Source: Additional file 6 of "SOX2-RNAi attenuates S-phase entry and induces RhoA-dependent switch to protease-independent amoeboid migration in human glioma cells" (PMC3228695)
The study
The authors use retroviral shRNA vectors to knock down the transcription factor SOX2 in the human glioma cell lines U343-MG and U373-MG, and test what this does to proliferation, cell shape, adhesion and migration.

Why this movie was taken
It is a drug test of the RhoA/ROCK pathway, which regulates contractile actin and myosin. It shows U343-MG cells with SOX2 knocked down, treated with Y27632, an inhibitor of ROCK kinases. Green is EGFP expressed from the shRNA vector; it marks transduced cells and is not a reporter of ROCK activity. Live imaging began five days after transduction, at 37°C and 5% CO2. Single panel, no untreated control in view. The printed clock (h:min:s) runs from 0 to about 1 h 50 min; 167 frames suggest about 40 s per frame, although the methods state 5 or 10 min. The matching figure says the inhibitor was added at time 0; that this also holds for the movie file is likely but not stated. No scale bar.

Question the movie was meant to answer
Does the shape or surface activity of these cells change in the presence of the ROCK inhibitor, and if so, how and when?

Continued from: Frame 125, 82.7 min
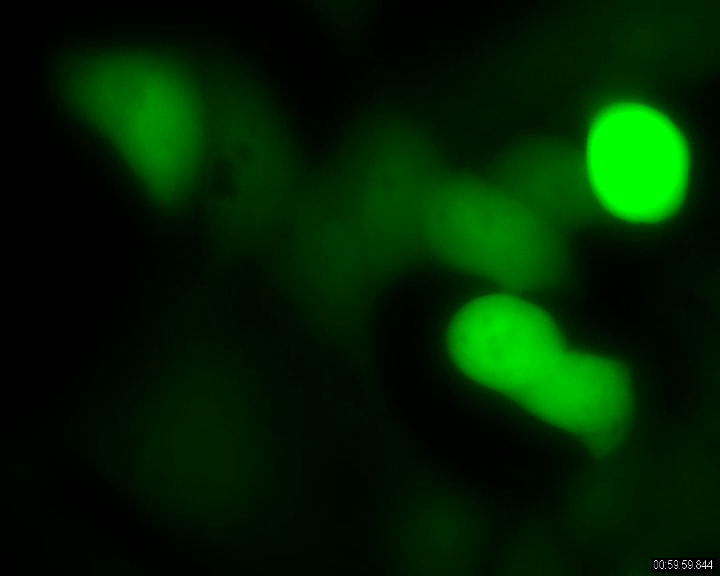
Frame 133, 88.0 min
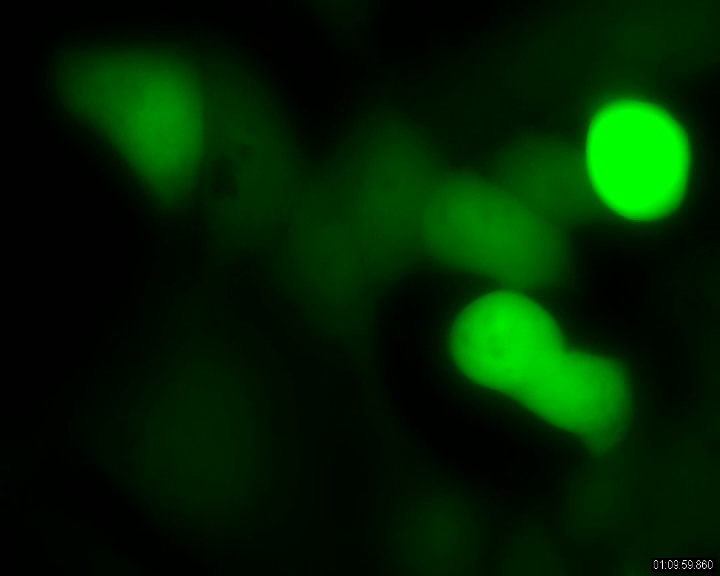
The cells remain bleb-free at 70 min of this recording, the only new time point here, so the quiet state now spans six time points from 20 to 70 min. That fits continued ROCK inhibition keeping cortical tension too low to start blebs, with no sign of escape through another myosin activator.

Reshaping has nearly stalled. The rounder touching cell has drawn in slightly on its far side and looks a little rounder, and the neck it shares with its partner has stopped widening, staying at about 0.7 of its width. This plateau weakens the idea that the pair is progressively flattening; the cells may simply have settled against each other. The brightest cell keeps its compact oval, and the flatter cell is essentially unchanged.

So at about 70 min, probably of drug exposure, the inhibitor's clear effect is on surface activity, without general spreading. EGFP remains inside intact outlines, so membrane rupture still does not explain the quiet.

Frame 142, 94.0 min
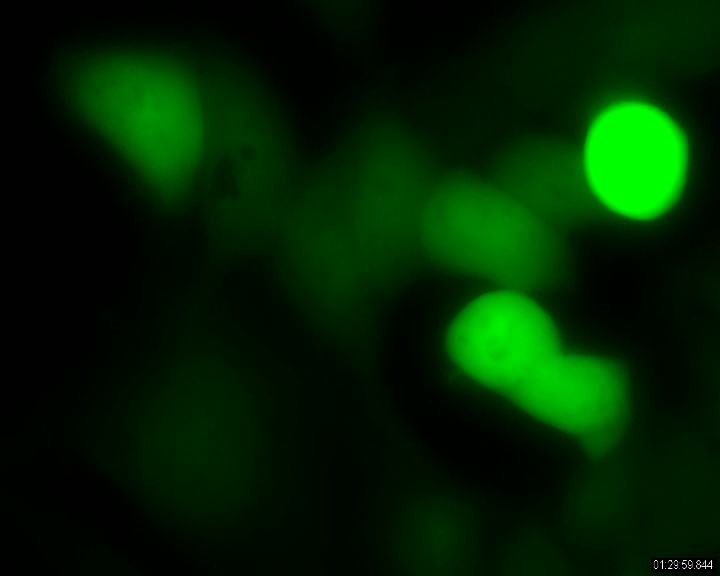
The cells remain essentially bleb-free at 80 and 90 min of this recording, so the quiet state now spans eight time points, from 20 to 90 min. Cortical tension probably stays too low under ROCK inhibition to restart blebbing, and no alternative myosin activator has visibly restored it.

One small exception appears at 90 min: the rounder touching cell has a faint, thin projection at its outer lower margin, and the edge there is a little less evenly curved. It is much dimmer and less rounded than the earlier EGFP-filled blebs, so it may be a thin process or membrane tether rather than renewed blebbing; a single image cannot say. In other cells, ROCK inhibition often leaves thin, tail-like processes, because weakly contractile cells retract their edges poorly.

The flatter cell's dim outer tip looks slightly shorter, perhaps through focus, and the touching pair keeps its broad neck. General spreading is still absent.

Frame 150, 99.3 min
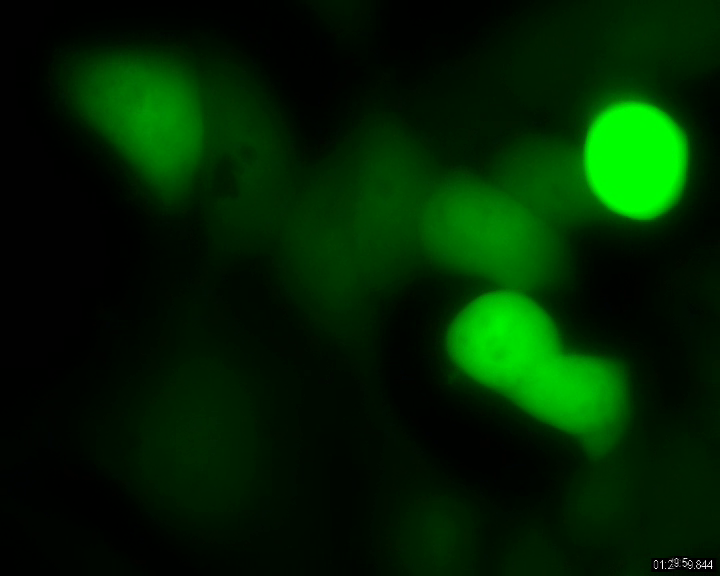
The cells show no change: every outline is identical and the clock, though its digits are now smeared, still appears to read 90 min of this recording, so one image is almost certainly being held. The bleb-free state therefore still rests on the eight time points from 20 to 90 min. The faint, thin projection on the rounder touching cell has not been shown to persist, so it remains undecided whether it is a slack membrane process or the start of renewed surface activity.

What the recording supports so far is a sustained loss of blebbing in cells of different shapes, with EGFP retained, as expected if ROCK inhibition lowers myosin tension. It cannot establish that ROCK is the only target involved: in vitro Y27632 also inhibits other kinases (PMC10508688), and no washout has been seen here to test whether blebbing returns.

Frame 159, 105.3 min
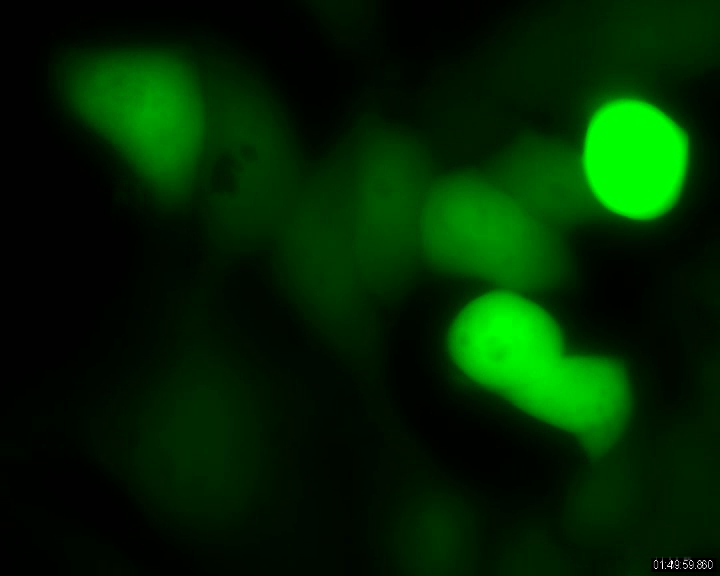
The cells remain free of rounded blebs at 100 and 110 min of this recording, so the quiet state now spans ten time points, from 20 to 110 min, and ROCK inhibition is probably still keeping cortical tension low. The image is somewhat crisper and brighter at 110 min, with EGFP-excluding spots clearer in the rounder touching cell, yet no beads appear, which further weakens blur as the explanation.

The thin projection on the rounder touching cell was gone by 100 min and no bleb replaced it, so it was not the start of renewed blebbing; a slack tether that retracted or left focus is more likely. At 110 min the flatter cell in turn has a faint, irregular fringe beside its lower tip. It is far dimmer than the old beads and not round, so it may be a thin membrane process, but a single image cannot say.

Slight reshaping continues. The brightest cell now has a distinct blunt corner on its outer flank, where only a faint shoulder showed before. This corner is not a bleb, and may reflect a soft cortex yielding at an attachment. The touching pair's neck is essentially unchanged, and there is still no general spreading.

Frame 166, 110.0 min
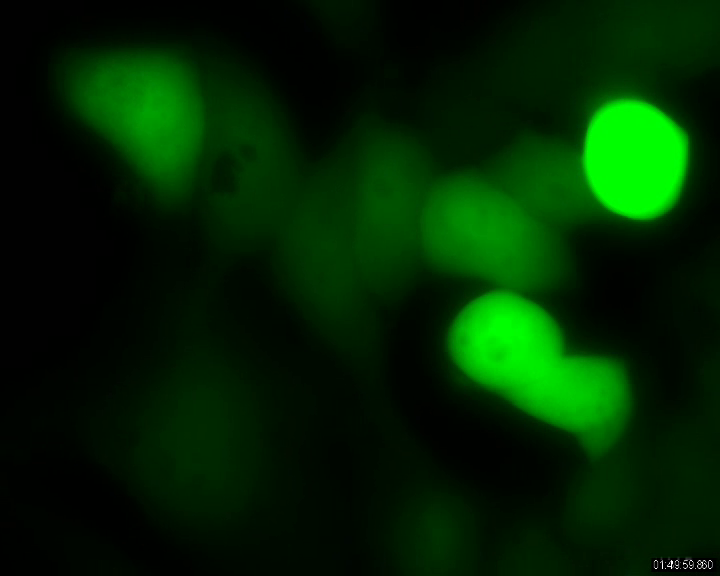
The cells show no change: the printed clock stays at 110 min of this recording and every outline is identical, so the last image is being held. The quiet state still rests on the ten time points from 20 to 110 min, and neither the blunt corner on the brightest cell nor the faint fringe on the flatter one has been shown to persist.

Across the movie, blebbing spread from two cells to most of them during the first three recordings, then stopped within about 20 min of the fourth zero, whether cells were rounded or flatter, and did not resume. That is what ROCK inhibition should do if myosin tension drives the blebs. In the study's companion movie of SOX2-knockdown cells with no drug mentioned, most blebbing cells were still blebbing after a similar two hours, so a shared stop is not usual there. The rounded cells stayed compact, so overall shape probably depends more on adhesion and contacts, or changes more slowly. The drug's timing is inferred from the response itself, and without a matched control or washout the movie cannot exclude handling, reduced ATP or other kinase targets as contributors. Nor can it show whether SOX2 loss caused the blebbing.

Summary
These SOX2-knockdown glioma cells bleb: myosin II, kept active partly by ROCK, probably tensions the actin cortex until cytoplasm pushes the membrane outward. EGFP fills and outlines the protrusions but does not report ROCK activity. The file appears to join four recordings, with the clock restarting three times and images held between time points (20 min apart in the first three, 10 min in the last). At first only the rounder and the flatter cell clearly blebbed; by 40 min of the second recording most labelled cells did, and protrusions were replaced between real time points. At the fourth zero (label 44), large blebs were already fewer on several cells, though that image is softer. By 10 min on that clock most cells were smooth, and the beaded middle area had resolved into separate smooth cells; the flatter cell and one small side bleb followed by 20 min (label 55.3). Rounded blebs did not return through 110 min; only faint, thin irregularities appeared, on the rounder cell at 90 min and the flatter cell at 110 min. Rounded cells stayed compact, while the touching pair's neck widened from about 0.4 to 0.7 of the rounder cell's width by 60 min and then held. Every labelled cell retained EGFP.

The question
The movie answers this partly. Surface activity changes clearly: blebs at labels 0 and 27.3 min are gone at 55.3 min (20 min of the fourth recording) and still absent at 82.7 and 110 min. Ten time points, from 20 to 110 min, show this quiet state. The flatter cell is the cleanest evidence, because it was beaded in all ten earlier images and cleared without a visible focus change; on the dim middle cells a focus shift may contribute. Overall shape changes little and unevenly, with no general spreading. The loss fits ROCK inhibition lowering cortical tension. In a companion movie of knockdown cells with no drug mentioned, single cells become smooth at different times, but most blebbing cells still bleb after about two hours, so a near-simultaneous stop is unusual. However, the time of Y27632 addition is inferred from the response itself, large blebs had already declined at the fourth zero, and there is no matched control or washout. Causation by the drug is therefore likely, not proven.

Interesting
1. Blebbing spreads before it stops. Cells that began smooth gained beads or lobes over the first two recordings. Rising contractility, a response to imaging or medium, or partly a change of focus could explain this; the spread is clear on the lower touching cell, whose outline changes, and less certain on dim cells. Bleb size is not fixed by cell shape, since that same cell switched from large lobes to fine beads. Confocal stacks every few seconds with membrane and myosin light-chain markers, at low light dose, would test it.

2. Blebbing stops without rounded cells spreading. Falling tension may be enough to stop blebs, while spreading needs adhesion. I am confident of the separation over 110 min, less so of the reason. Following cells longer on more adhesive matrix, with focal-adhesion markers and a blebbistatin comparison, would test it.

3. The touching cells come to share a broad neck, and the dip in EGFP at their contact, about 30% at 10 min of the last recording, is gone by 50 min. This could be softened contact, overlap, incomplete cytokinesis or fusion; I am unsure which. A membrane dye with confocal sections, and photobleaching EGFP in one cell to see whether its partner loses signal, would show whether their cytoplasm is continuous.

